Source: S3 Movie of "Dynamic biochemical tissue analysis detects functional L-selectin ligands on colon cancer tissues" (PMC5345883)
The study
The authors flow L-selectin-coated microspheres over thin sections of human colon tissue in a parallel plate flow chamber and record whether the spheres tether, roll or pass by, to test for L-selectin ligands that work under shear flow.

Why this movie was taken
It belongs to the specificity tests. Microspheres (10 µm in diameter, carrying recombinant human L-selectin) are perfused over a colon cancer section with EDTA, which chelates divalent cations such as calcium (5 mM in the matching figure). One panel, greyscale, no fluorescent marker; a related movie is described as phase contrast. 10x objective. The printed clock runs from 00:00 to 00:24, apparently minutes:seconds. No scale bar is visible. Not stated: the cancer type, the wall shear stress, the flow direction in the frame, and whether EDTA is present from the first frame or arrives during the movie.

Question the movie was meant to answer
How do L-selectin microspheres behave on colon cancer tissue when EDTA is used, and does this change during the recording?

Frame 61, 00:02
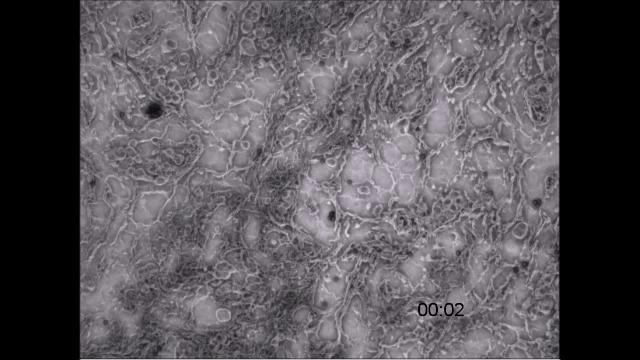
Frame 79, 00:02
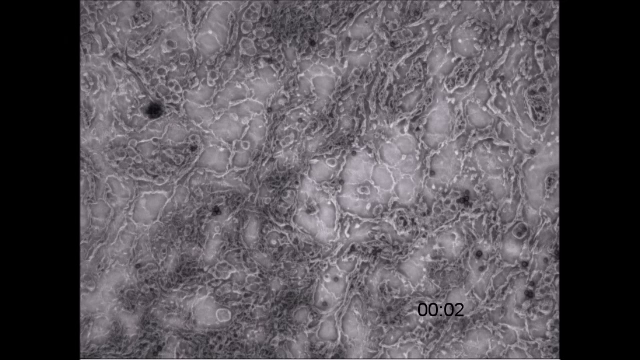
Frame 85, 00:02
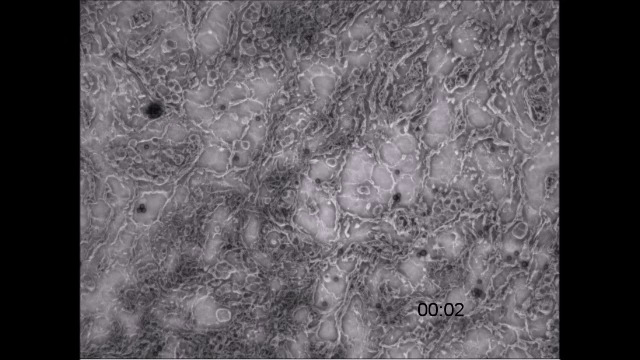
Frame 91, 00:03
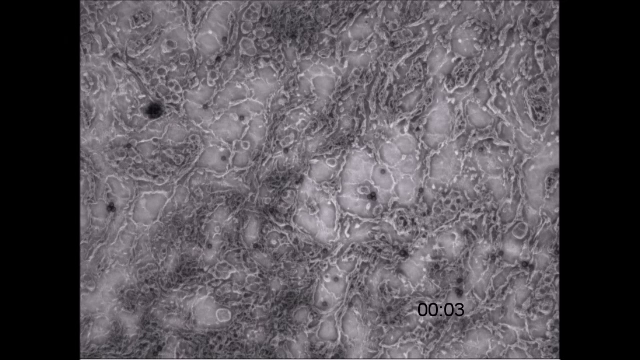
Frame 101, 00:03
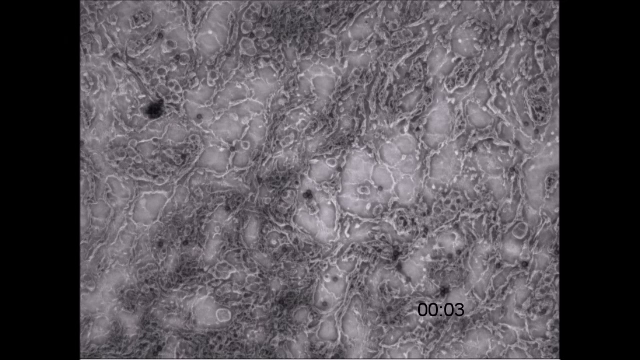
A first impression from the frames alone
Brief stops fade during the recording while free drift speed stays about the same. Seen: between about 00:02 and 00:10 many single spheres slow or stop for a fraction of a second up to nearly 3 s. Roughly four in ten tracked singles had a slow stretch. After about 00:16 I found no clear new stop, although drift speed is similar. Established: L-selectin's lectin domain needs calcium. Inference: EDTA may take effect progressively during the clip, which would make it a transition and not a simple negative control. Loss of sticky sites or a change in which spheres arrive would look alike.

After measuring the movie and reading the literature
Sphere stops vanish during an EDTA movie
In one clip, 22 of 82 early L-selectin spheres slowed or stopped on the cancer tissue but 0 of 50 tracked after 15 seconds did, which is the loss of sticking under EDTA that the authors already describe in the movie's caption.

What cannot be tested comes first: there is one EDTA movie, no calcium-only run of the same field and no visible front, so the cause is inferred. What is seen is a clear change in behaviour on this section, and the authors already report it.

Early on, many L-selectin spheres drifting leftwards slow or stop, and a few are held for seconds. Later ones glide across. After subtracting the still tissue, removing repeated frames and linking track fragments, 22 of 82 single spheres starting before 10 s had a slow stretch, 2 of 33 from 10 to 15 s, and 0 of 50 after 15 s. New stops per 1000 pixels were 2.17 at 4-7 s, 0.72 at 7-10 s, 0.18 at 10-13 s and zero afterwards. The first bin, 1-4 s, was only 0.37, so the decline is not smooth from the start.

Flow did not collapse: moving spheres have a median speed of 89 to 104 px/s up to 22 s, then 113. Sphere number fell about threefold by 14 s and partly recovered without stops returning. Over spots where spheres had stopped, 10 of 44 early passes were slow and 0 of 38 late ones. My first test of slow, near-surface tracks was inconclusive (p = 0.11). Matching by free speed gave 9/27 early against 0/15 late at 60-90 px/s (p = 0.016), and 11/46 against 0/24 at 60-100 px/s (p = 0.012); narrower bands were not significant alone. Height above the tissue is therefore an unlikely but not excluded contributor.

Two points speak against complete release: one dark object stays until 21.0 s and a pair of particles stays throughout. The last tracked stop ends near 14 s.

Control hIgG spheres gave 13 slow events over four panels, 2 early and 11 late, so they are rare and do not fade. Marked rolling in S1 continues to the end, seen only in overlays on other fields.

L-selectin's binding domain needs calcium (abstract), so EDTA taking effect mid-clip is the best explanation. The S3 caption says adhesion was abolished 'after 18 seconds of video', and S4A Fig plots the drop in interactions. EDTA is not mentioned in Methods. The sister paper PMC6560120 uses EDTA as a negative control. What is left is a time course, a site test and a speed match: a refinement of a known control, of low interest.

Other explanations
1. Fewer spheres, or spheres higher above the tissue (0.1). For: number falls about threefold by 14 s; height is not measured directly; narrow speed bands and the slow-tracks-only test (p = 0.11) are inconclusive. Against: number recovers without stops; matched free speed p = 0.016 and 0.012; 0/38 late passes slow at former stop sites.
2. Restart of flow over settled spheres (0.04). For: several are held at 1.4 s. Against: most onsets are in moving spheres at 4-9 s.
3. Loss or blocking of tissue ligand, or a change in the spheres arriving (0.04). Against: marked rolling continues to 00:49 in the S1 overlays, but on other fields; not tested here.
4. Higher shear (0.01). Against: drift speed near constant to 22 s; the rise to 113 px/s comes after stops ended.
5. Tracking or video artefact (0.01). The same detector finds stops early; the raw position-time plot shows them.

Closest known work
Nearest: PMC5345883 (opened, source), same movie and same conclusion; what is left is a time course, the site test and the speed match. PMC6560120 (opened at EDTA passages): same assay with P-selectin spheres, 10 mM EDTA as an endpoint control, not a transition. PMC4694797 (opened at EDTA passages): 10 mM EDTA lowers L-selectin binding to MUC16 and PODXL to baseline by force probe, no flow. PMC6527602 (abstract only): L-selectin has a calcium-dependent lectin domain.

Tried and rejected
A 45 px size cut removed nearly all spheres. The first near-surface test (p = 0.11) selected tracks by a speed that stops themselves lower, so it was redone with free speed from moving steps only; both are reported. The median background hides objects held for over half the clip, so those were sought separately. S1 cancer panels were not tracked because overlays cover the spheres.

